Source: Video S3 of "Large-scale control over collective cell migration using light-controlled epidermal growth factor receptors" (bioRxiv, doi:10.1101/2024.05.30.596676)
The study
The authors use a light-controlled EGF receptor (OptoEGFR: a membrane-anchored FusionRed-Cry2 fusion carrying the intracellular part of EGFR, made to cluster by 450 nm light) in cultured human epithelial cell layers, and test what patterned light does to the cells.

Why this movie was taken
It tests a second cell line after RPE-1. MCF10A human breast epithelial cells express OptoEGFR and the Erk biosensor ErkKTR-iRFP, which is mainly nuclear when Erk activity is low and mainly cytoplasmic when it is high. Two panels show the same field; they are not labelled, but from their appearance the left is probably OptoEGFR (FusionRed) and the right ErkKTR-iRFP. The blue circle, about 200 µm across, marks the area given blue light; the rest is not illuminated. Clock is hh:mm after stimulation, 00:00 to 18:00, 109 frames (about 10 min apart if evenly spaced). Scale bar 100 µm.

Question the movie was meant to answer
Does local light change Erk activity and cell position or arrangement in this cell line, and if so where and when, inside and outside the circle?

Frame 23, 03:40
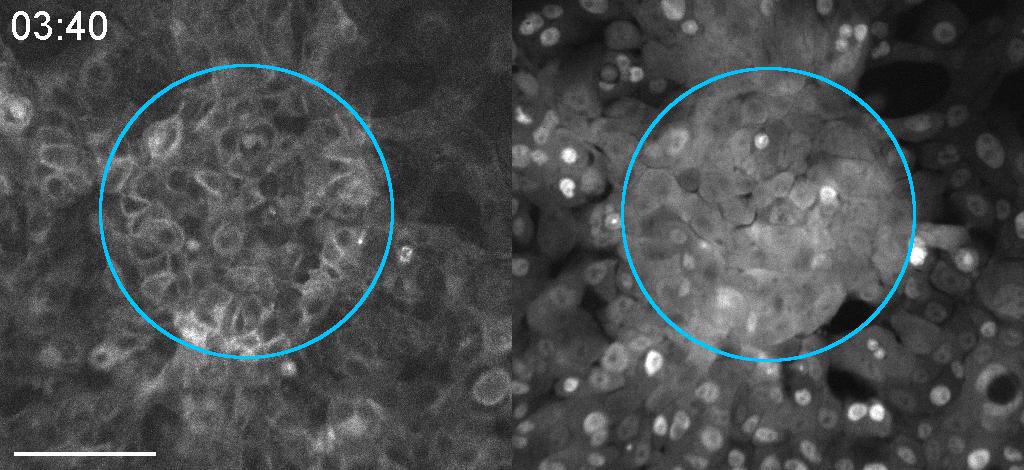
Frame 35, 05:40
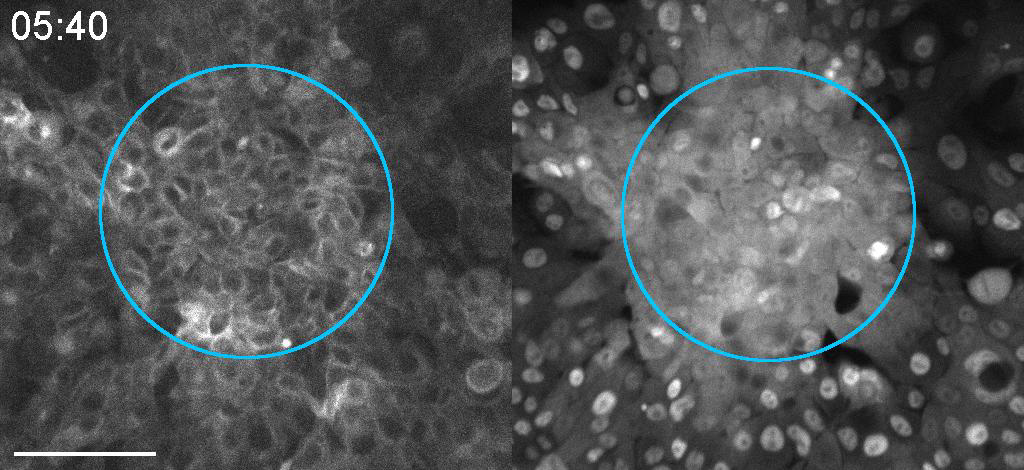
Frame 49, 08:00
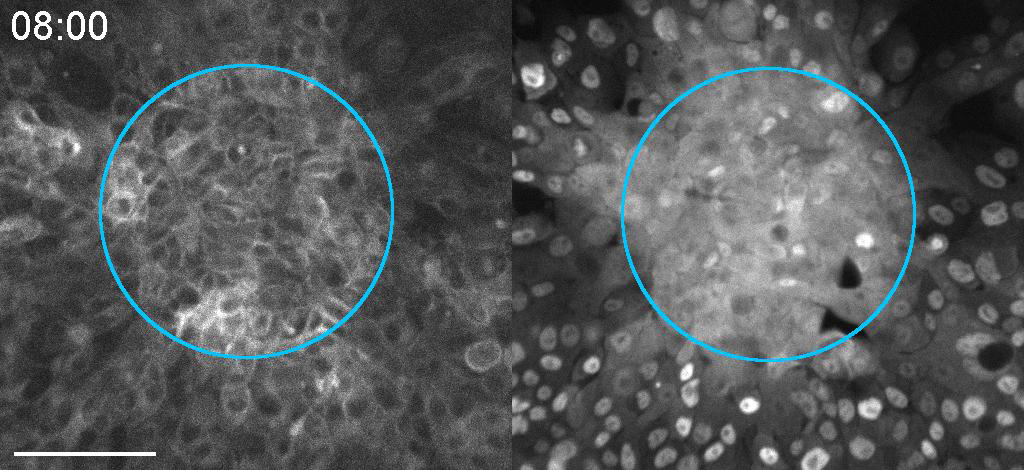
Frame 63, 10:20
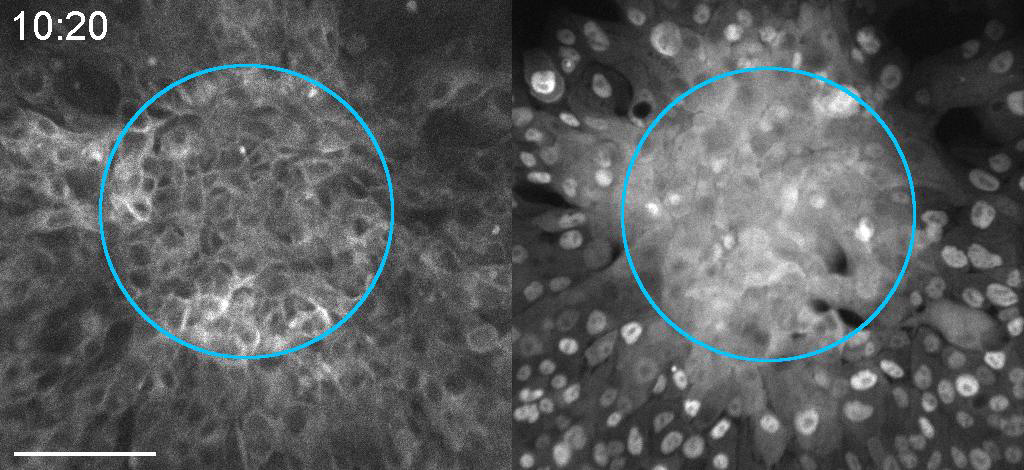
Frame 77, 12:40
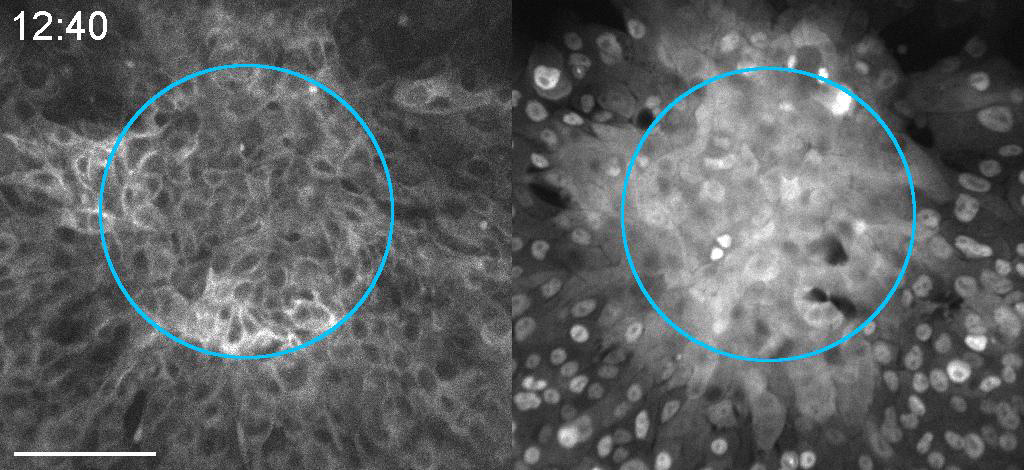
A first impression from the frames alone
A bright OptoEGFR band stays pinned to the light boundary instead of being carried inward. Seen: an OptoEGFR-rich crescent forms along the lower rim by about 03:00-03:40, stays there for over 14 h and intensifies. A left cluster already bright while unlit is carried to the boundary and forms a very bright narrow patch there from about 14:20. The interior stays much dimmer and even. Inference: high-expressing cells may stop as soon as light activates them, giving sorting by receptor level. Alternatively newcomers carry undegraded receptor while long-lit interior cells have internalised or degraded theirs, leaving a ring that records time since activation. Crowding alone does not predict why the band should stay at the light edge.

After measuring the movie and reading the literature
Bright receptor rim moves inward, not pinned
In one movie of breast epithelial cells gathering in a lit circle, the light-controlled receptor ends up brightest just inside the light edge, but 59 of 70 bright features tracked there moved inward over five hours, so the rim seems to be refilled rather than fixed, while bright features deeper inside slowly dim late in the movie.

When a 200 um disc of an MCF10A layer is lit, neighbouring cells stream in. The first reader proposed that a bright OptoEGFR band stays pinned to the light edge. What is untested comes first: no cell could be followed across the drawn edge (0 of 273 starts), there is one field, and nothing perturbs the receptor.

The rim is real. OptoEGFR just inside the edge equals the interior at the start and is about 1.5 times brighter at 18 h, in 16 of 18 sectors; the lower crescent is visible from 3 h. The Erk reporter in the same pixels is a dome, and a crude nuclear count shows no crowding at the rim, so thickness alone does not explain it.

The material is mostly not pinned. Of 70 bright rim features followed for 5 h, 59 moved inward by more than 10 um; 11 did not. Kymographs show streaks sliding inward and fading as others replace them. Patches after about 13.5 h do look stationary, but the whole lit tissue is then slow. Bright regions are not slower than dim ones in 5 of 6 comparisons, against stopping by high expressers.

Why is the interior dimmer? A time-reversal test separates real dimming from the bias of choosing bright features. For starts at 9-15 h, bright interior features dim forward (55 of 57, x0.86) more than backward (37 of 55, x0.94), while outside the light only 23 of 85 dim. For starts at 4-9 h there is no difference, so early dimming is not shown. Late signal loss is therefore likely in this field. That it is receptor degradation is inference: bleaching, focus and geometry remain, mean receptor of entering parcels does not fall, the reporter itself rises under light without convergence, and RPE-1 shows no such extra dimming.

The best account is a refilled rim over an interior losing signal late. Bright late arrivals jamming in slow tissue, and receptor trapped in the lit part of straddling cells, remain as contributors.

The pattern cannot be replicated here: no other opened movie shows this channel in MCF10A, and RPE-1 in a similar circle is brightest at the centre. The paper prints the rim in Fig. S1C without comment and reports an edge peak of density and height in larger RPE-1 discs, a different quantity. Light-driven internalisation of another receptor is known. Interest is modest.

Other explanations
1. High expressers stop first (about 8%). For: patches gather at the rim, and late ones are slow. Against: bright thirds move inward at least as fast as dim ones in 5 of 6 comparisons at r 1.15-1.35 and 0.75-0.88; the exception is 6.4 vs 6.6 um/h. Among rim features starting at 9-13 h, 19 of 27 bright but only 2 of 33 dim moved >10 um.
2. Late arrivals are high expressers that jam at the edge of slow, dense tissue, without receptor loss (about 30%). For: bright left cluster before entry; bright cells outside move faster; tissue slows to about 1 um/h; bulk-sorted, variable line. Against: late dimming inside.
3. Trapping of mobile receptor in the lit part of straddling cells (about 20% as contributor). For: late step at the line 1.26 in OptoEGFR vs 1.08 in ErkKTR. Against or untested: the early ErkKTR step is almost as large (1.29 vs 1.30), and the crossing test failed.
4. Density or height peak as in 1 mm RPE-1 discs (about 10% as whole cause). Against: no ErkKTR or count peak at the rim.
5. Bleaching by blue light (about 20%). It predicts the same late interior dimming, with no control in MCF10A. Against: RPE-1 signal rises under light.
6. Display or focus artefact (about 5%): no saturation, and no ring in ErkKTR.

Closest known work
Nearest opened: source preprint 10.1101/2024.05.30.596676. Same movie and rim image (Fig. S1C), and an edge peak of cell density and height in large RPE-1 discs. Left as new: in MCF10A the receptor rim has no matching ErkKTR peak, its bright features move inward, and interior features dim late.
Nearest for mechanism, opened at passages: PMC13531928, a light-activated H3 receptor fusion internalised after sustained light. Same: light-driven receptor internalisation. Differs: GPCR, within about an hour, no migration or ring; internalisation was not tested here.
Abstracts only: PMC2228318 (receptor downregulation, EGFR as example), PMC5482817 (CRY2 clustering), PMC7654314 (RTK light control review).
No receptor ring made by cell influx was found in seven searches.

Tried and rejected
The early dimming of the bright crescent was dropped as evidence of receptor loss: the time-reversed test gives the same fall. Tracking across the edge failed, 0 of 273, probably because the tracker locks onto the interpolated line; velocity at r 0.9-1.1 was set aside for the same reason. Nuclear counts are only a rough check (marks on the masked line and label boxes). A fluorophore effect for the fast edge step was dropped because ErkKTR shows a similar early step.

